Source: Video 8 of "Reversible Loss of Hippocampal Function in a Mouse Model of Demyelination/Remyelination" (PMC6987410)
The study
The authors feed mice cuprizone, a copper chelator that damages oligodendrocytes and is used to cause demyelination, then return them to normal diet. They record from the same mice weekly by two-photon calcium imaging through a window implanted over the hippocampus.

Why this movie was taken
It is one of a set from mouse 1 (male, Thy1-jRGECO1a line 8.31) at different stages of the diet. It shows spontaneous activity in the dentate gyrus (DG) on day 53, the last day of 0.3% cuprizone. The mouse is lightly anaesthetised. Projection neurons express the red calcium indicator jRGECO1a (shown in grey; brighter when calcium rises during firing); its signal is expected mainly in the cytosol and weak in the nucleus. Single panel, one field of view, 1100 nm excitation. Acquired at 30 Hz, with frames averaged to 15 Hz for analysis; the printed clock runs from 0.20 to 199.73 s. Which DG blade, the depth and the scale are not stated.

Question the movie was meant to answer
What spontaneous calcium activity, if any, do DG neurons show at this stage, in which cells and when?

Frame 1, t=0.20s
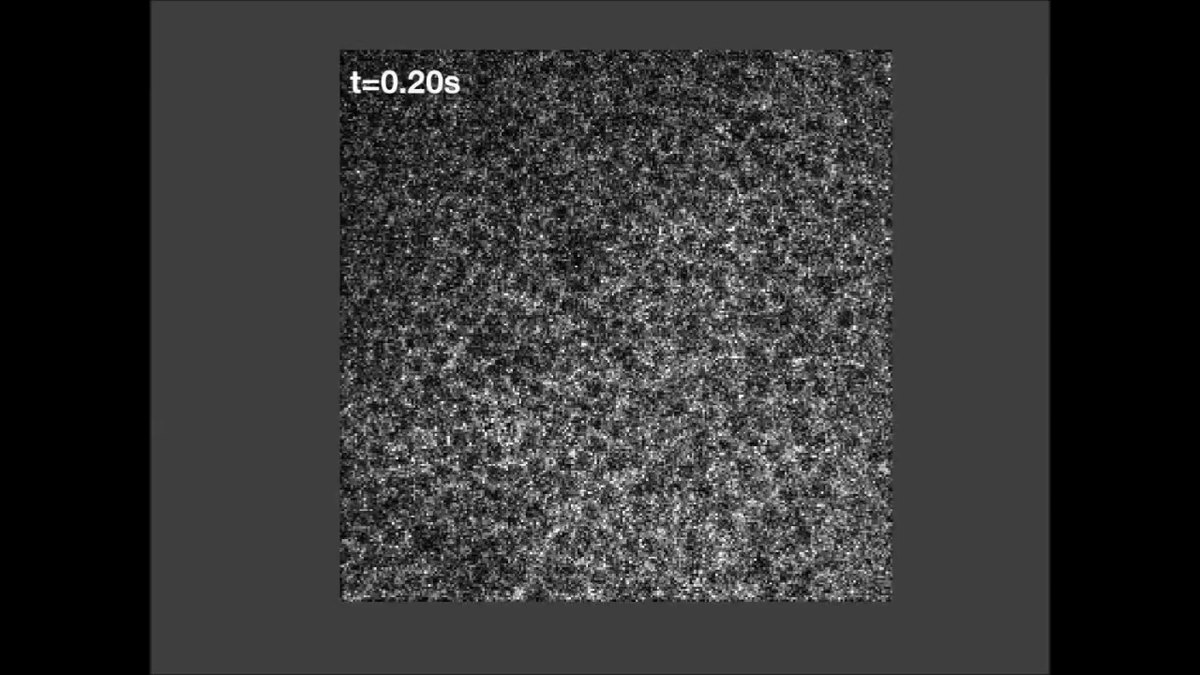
The dentate gyrus is the hippocampus's entry gate: granule cells, packed in a dense layer, receive entorhinal input on their dendrites and pass it through mossy fibres to hilar neurons and CA3. From other work, these cells rest at quite negative potentials and are held down by local interneurons, so few fire at any moment, which is thought to help keep similar memories distinct. Each burst of spikes opens voltage-gated calcium channels, and jRGECO1a in the cytosol brightens within tens of milliseconds, then fades as calcium is cleared. In the visual cortex of this mouse line the fade has a half-time of about 135 ms [PMC6181368], so a rise lasting a second or more would suggest continued spiking, unless these cells clear calcium more slowly.

By day 53 cuprizone would be expected to have killed many oligodendrocytes. Granule-cell axons are themselves unmyelinated, so any change in firing here would probably come through myelinated inputs, interneurons, gliosis or the drug's wider effects. The movie asks whether such neurons fire spontaneously, singly or together, under light anaesthesia, which itself alters firing.

At this instant no neuron stands out with a calcium rise. The tissue gives a weak, grainy signal with faint dark, roughly round gaps in a brighter mesh, probably nuclei surrounded by thin cytosol in crowded somata at resting calcium. Photon noise is strong enough to hide small transients, so one frame cannot establish silence.

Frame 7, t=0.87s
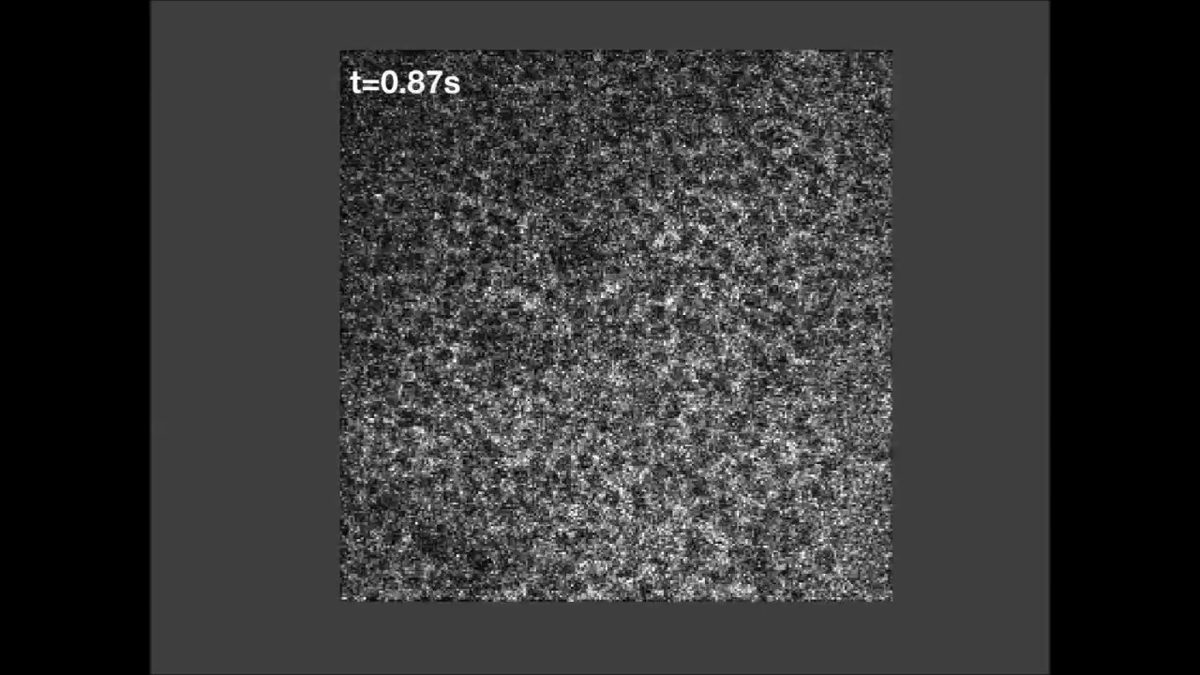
Over these two-thirds of a second, the dentate neurons show no calcium rise that can be told from noise. A burst in a granule cell should fill its thin cytosolic rim with jRGECO1a signal and stay bright across several frames, but the scattered bright specks change from one moment to the next and none holds on one soma. Nor does the layer brighten together, so there is no sign of a large synchronous discharge in this interval.

The dark round gaps are now somewhat clearer and closely spaced, which supports reading them as nuclei in a packed cell layer. One faint ring near the dimmer edge of the layer could be the cytosol of a larger soma, but it is seen clearly only once, so it is not evidence of firing.

Such quiet fits the sparse firing known for granule cells, probably helped by inhibition and anaesthesia, and says nothing yet about cuprizone. Single spikes could still be missed.

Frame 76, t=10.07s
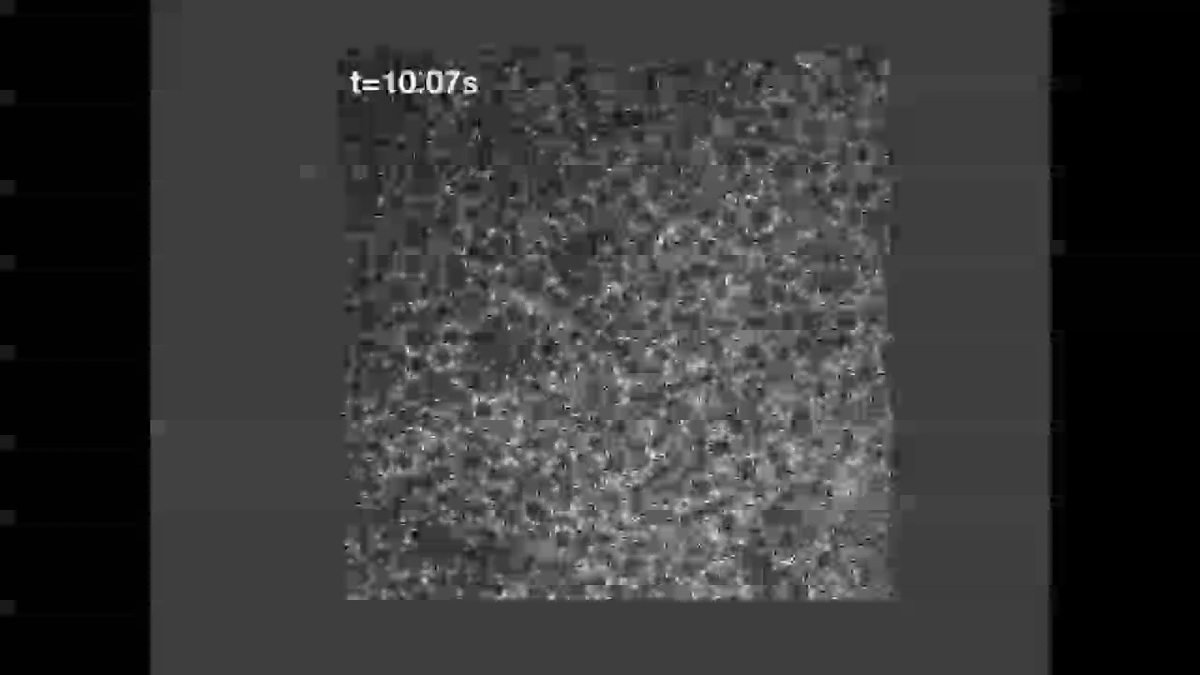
The dentate neurons still show no calcium rise that stands out, so the quiet seen at the start now extends, as far as can be judged, to about ten seconds. No soma holds a bright cytosolic rim, and the layer never brightens as a whole. A sustained or repeated population discharge, which would keep jRGECO1a bright across many cells for a second or more, is therefore unlikely here. Short, isolated bursts could have come and gone between the moments compared, and video compression now blurs fine detail, so the smoother texture should not be read as falling calcium.

The dark gaps with brighter surrounds are easier to see across much of the layer, as expected of closely packed somata at resting calcium. The faint ring noted earlier is not clearly visible again, so it was probably noise. Strong inhibition and anaesthesia could both explain the quiet; these frames cannot separate them from an effect of cuprizone.

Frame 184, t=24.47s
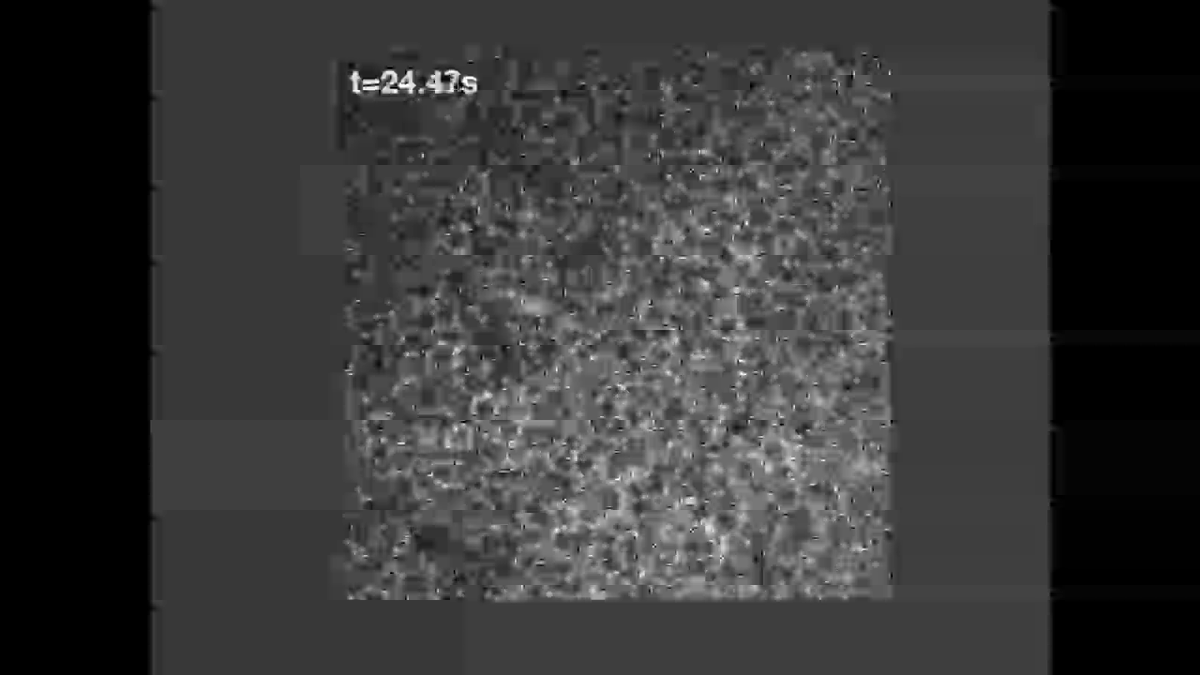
The dentate neurons stay at what looks like resting calcium until about 24 s, when one soma probably begins to respond. None of the more than 300 somata rises above the noise from 10 to 24.2 s. Then, at the very end, a soma in the lower part of the dimmer side of the layer brightens by about a third. The whole layer brightens by some 3 to 4% at the same moment, which could be a weak rise in out-of-focus neuropil or only a change in recorded brightness. One moment cannot show how long either lasts.

A small patch beside the dimmer part of the layer is slightly brighter than its surroundings throughout, so it is resting signal, probably more indicator or denser neuropil, rather than firing.

The small dark gaps hold their places when many moments are averaged, each about one cell spacing from the next and ringed by brighter cytosol. They are therefore nuclei of a packed granule-cell layer, although noise hides most of them in any single frame. A larger dark patch also stays in place, probably a blood vessel or a gap among labelled cells, so the field is holding steady.

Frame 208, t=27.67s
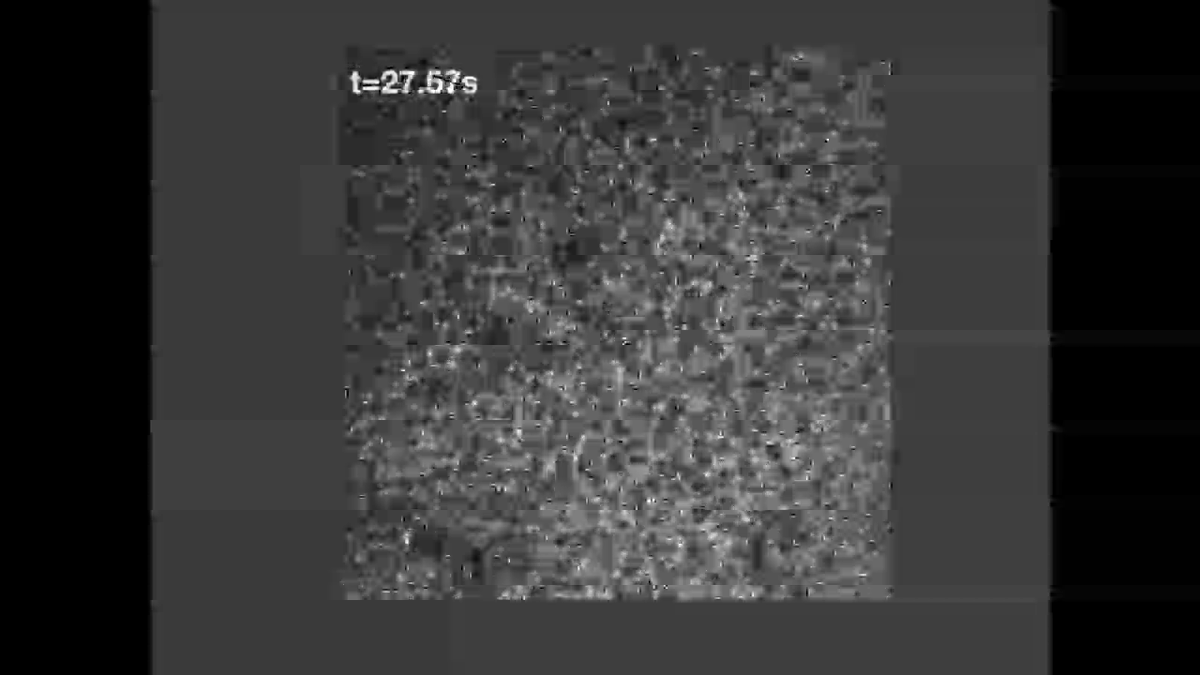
Two dentate neurons probably fire in this interval, after the early quiet. The soma that began to brighten at about 24.5 s, in the lower part of the dimmer side of the layer, dims within a second, then rises again by about a quarter at 26.2 to 26.6 s and is near rest by 27.8 s. Two peaks 2 s apart suggest two bursts of spikes, because jRGECO1a should largely fade between them. A second soma, about three cell spacings away and nearer the larger dark gap, shows a partial rise of about 40% at 25.0 to 25.4 s. Both are hard to see in single frames, where heavy compression blurs the ring shape.

The small overall brightening of the layer at 24.5 s fades over the next few seconds, alongside these events. A shared synaptic drive that brings out-of-focus neuropil up with a few somata is possible, but a change in recorded brightness cannot be excluded. The other somata stay near rest, so this is sparse firing and not a population discharge. Single spikes could still be hidden.

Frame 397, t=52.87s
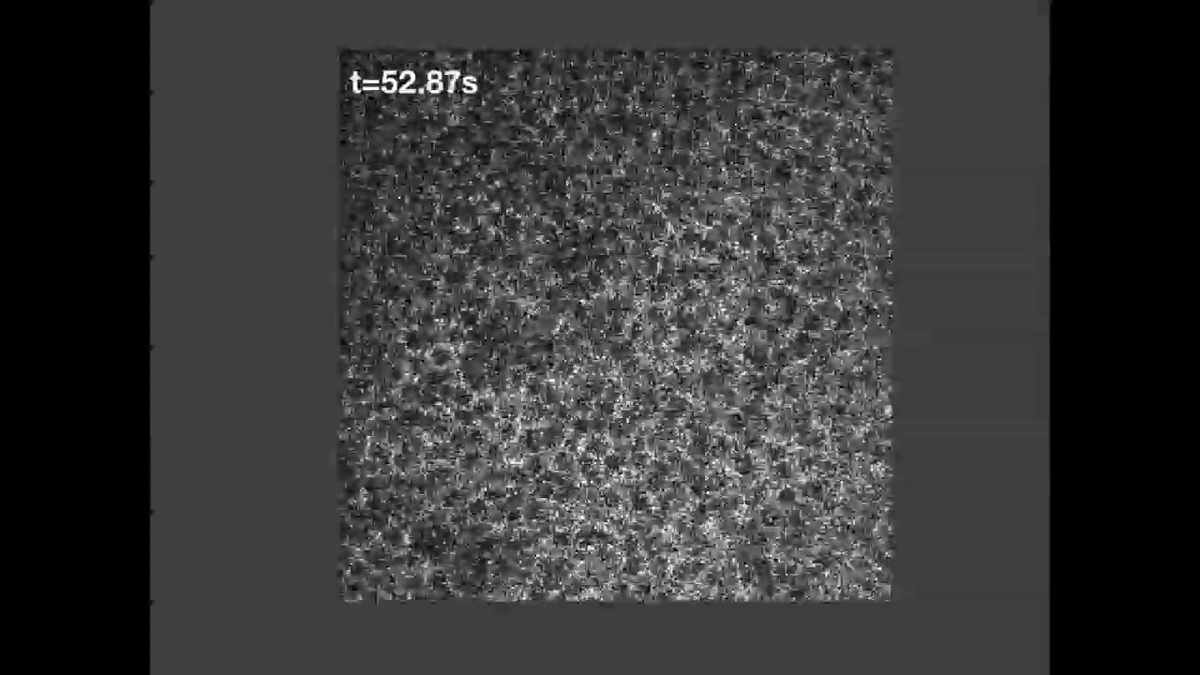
Several granule-layer neurons fire in this interval, some more than once. The soma first suspected near 25 s forms a clear ring at about 33.8 s and again from 35.4 s, taking over a second to fade, with a weaker return at 39 s. The neighbour about three cell spacings away, nearer the dark gap, rises weakly at 36 s and strongly from 39 to 42 s, peaking some 80% above rest at 41.4 s as an almost closed ring. These are two different cells. A ring is what jRGECO1a in cytosol around a dimmer nucleus should give. A third soma, about a dozen cell spacings across the layer, brightens by up to half at 40.2 to 41.8 s, overlapping the strong event.

The layer then quietens, apart from a smaller rise in the neuron near the gap at 51 s. A fourth soma, about five spacings from it, climbs from 51.4 s to nearly 60% above rest at 52.2 s and is falling as the interval ends. Rises that last one to three seconds outlive the indicator's expected fade, so spiking was probably prolonged or repeated.

The overlaps at 36, 39 to 41 and 51 to 52 s could reflect shared input or chance. Most neurons stay at rest, consistent with strong inhibition; nothing here reveals an effect of cuprizone.

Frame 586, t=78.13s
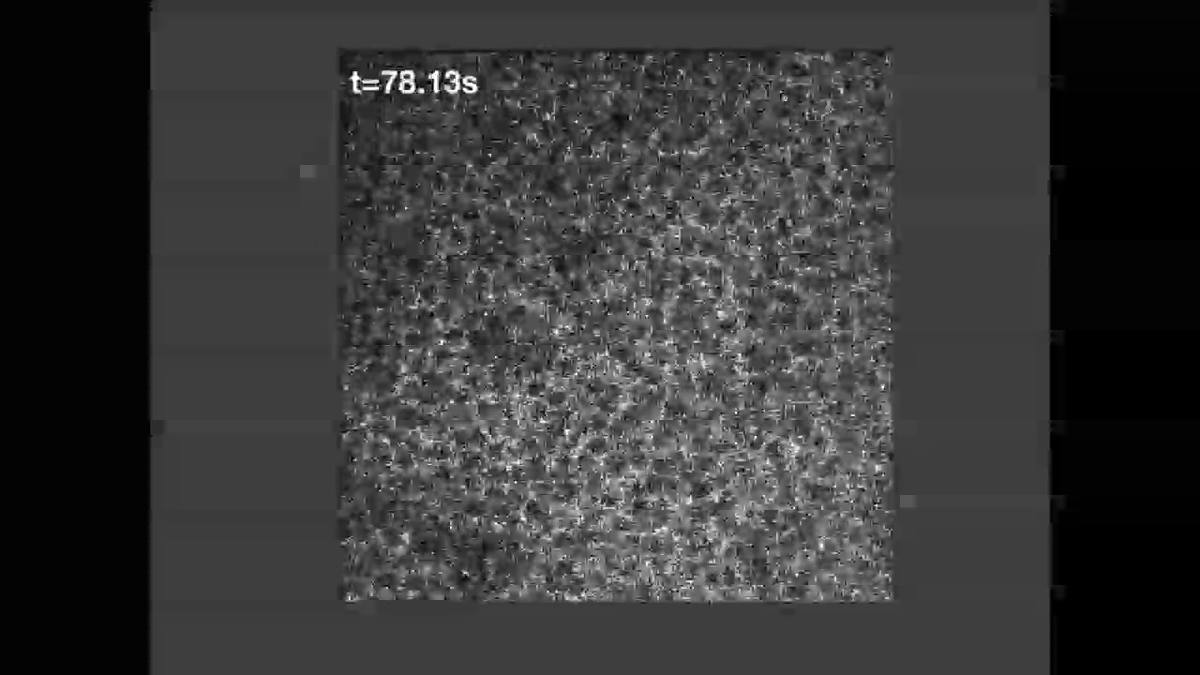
Two dentate neurons fire repeatedly here, partly together. The neuron near the dark gap in the lower part of the layer bursts alone at 60.2 to 61.0 s, about 80% above rest, then again for about four seconds from 67 to 71 s. Its bright outline around a dimmer nucleus matches the cell that fired at 41 s. The second neuron, about five cell spacings away and last active at 52 s, joins it at 68 to 69.4 s, rises again at 70.6 to 71.4 s, and reaches its strongest peak, about 80% above rest, at 74 s. The first neuron rises at 73 to 74.2 s as well and fades first; the second takes until about 77 s. Both are at rest by 78.1 s.

Rises lasting two to four seconds, with separate peaks, fit repeated bursts of spikes, each renewing calcium entry before it is fully cleared. The repeated overlap makes a shared input or a local link more attractive than chance, but the first burst at 60 s was not shared, so the coupling is loose.

Their neighbours stay dim, so the activity is sparse and not a population discharge. This fits strong inhibition of granule cells, although cell type is not shown, and it cannot be attributed to cuprizone without comparison stages.

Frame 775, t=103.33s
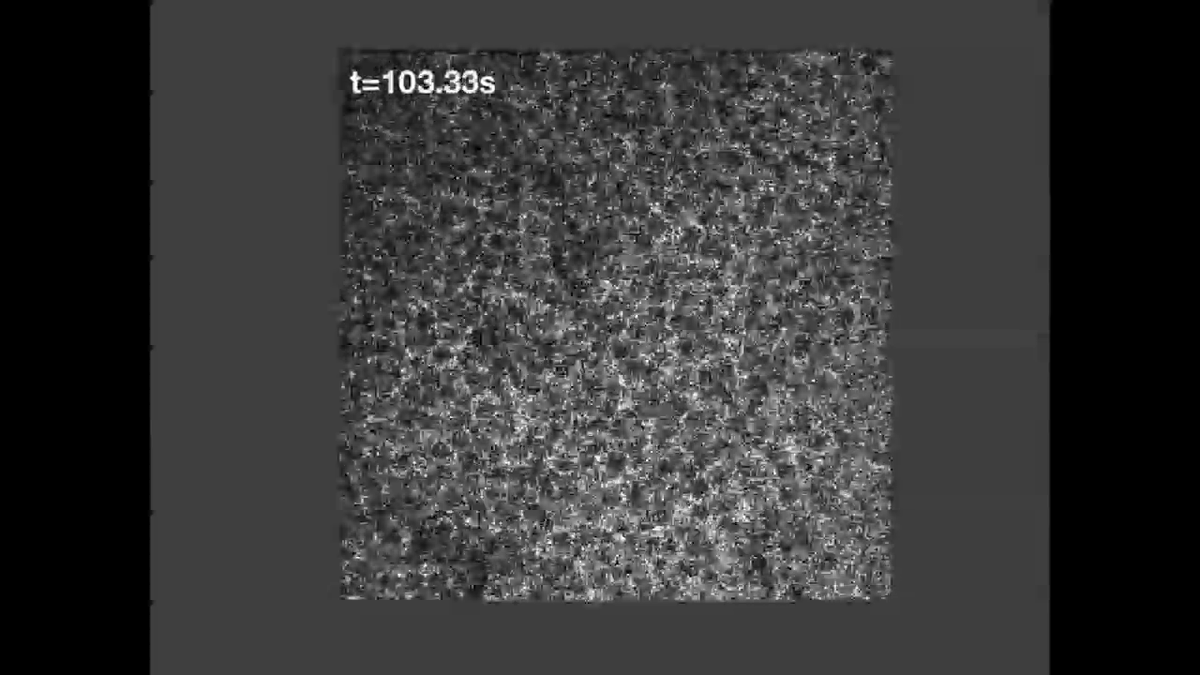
A third strongly active dentate neuron fires in this interval, far across the layer from the two cells active near 68 to 75 s. It rises at 85.0 s, stays up in two or more peaks until 87.4 s, returns to rest for about three seconds, then fires again at 91.0 s, about 60% above rest, and fades by 93 s. The return to rest between them shows two separate episodes, each cleared by pumps and exchangers, and the first probably contained several bursts.

As the second episode fades, the neuron most active at 74 s fires again, nearly 60% above rest at 92.2 to 92.6 s and clearing by 94 s. The neuron near the dark gap gives a weaker rise at 91.4 to 92.2 s and another at 102 to 103 s. Three cells are thus active within about two seconds, though most of the layer stays dim.

This clustering could reflect a passing input that reaches several cells, or chance among cells that fire often. It remains far from a population discharge, and the long quiet stretches between are expected of granule cells under strong inhibition. Smaller or shorter transients could be missed.

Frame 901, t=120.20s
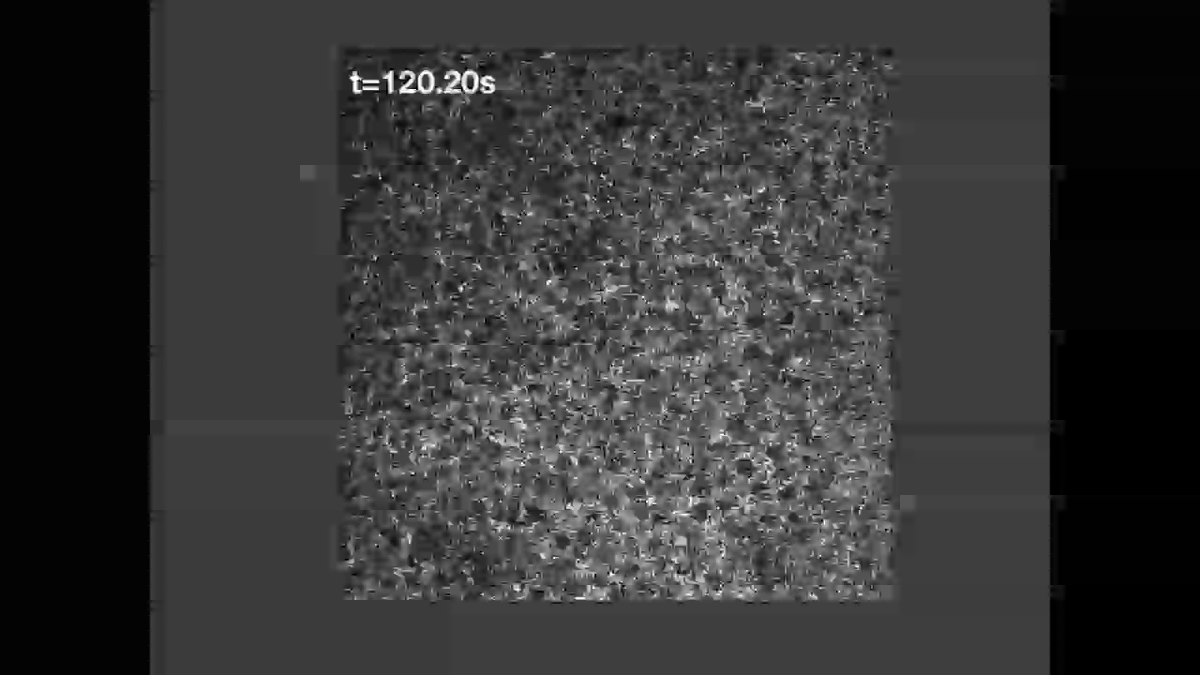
Three already active dentate neurons fire again here, two of them overlapping. The neuron near the dark gap bursts at 105.0 to 106.6 s, about 70% above rest, with its usual ring around the nucleus. After a quiet spell, the neuron five cell spacings away rises from 113.8 s and peaks at 115.4 s; the one near the gap follows at 115.4 to 117.0 s; and the neuron far across the layer, last active at 85 to 93 s, flashes at 117.4 s. The layer as a whole is about 3% brighter near 116 s, which could be out-of-focus neuropil sharing the drive or a change in recorded brightness.

The flash at 117.4 s forms a bright cap beside a dark centre and is about 65% above rest in one sample, falling to 16% within 0.4 s. That fits a single short burst and fast clearance. The other two hold their signal for one and a half seconds or more, so they probably kept spiking.

The three events fall within four seconds, which suggests a common input, though chance remains possible. The neighbours stay dim, so firing is still confined to a few cells, consistent with strong inhibition.

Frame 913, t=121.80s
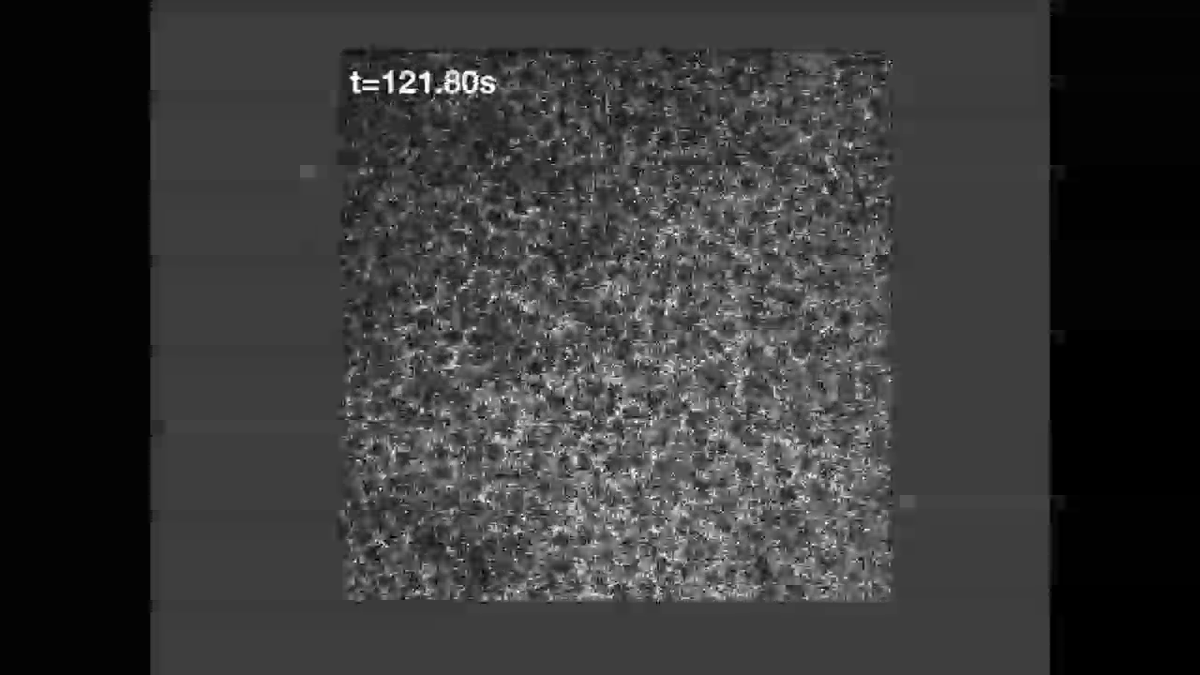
The dentate neurons have fallen back to resting calcium, and none shows a convincing burst during these 1.6 seconds. No soma rises beyond the ordinary flicker at moments 0.4 s apart. That spacing would catch most prolonged activity, but the event at 117.4 s was strong in only one such sample, so a single short burst could be seen once or missed. Bright specks and partial rings appear, and a faint, elongated patch in the lower part of the layer recurs, but none holds on one soma clearly enough to count as firing.

The neurons active at 114 to 117 s do not visibly fire again here, so their overlap did not start a sustained discharge, and their neighbours show no delayed response. Brief firing followed by quiet fits strong inhibition and low excitability under anaesthesia, though single spikes could still be hidden in the noise.

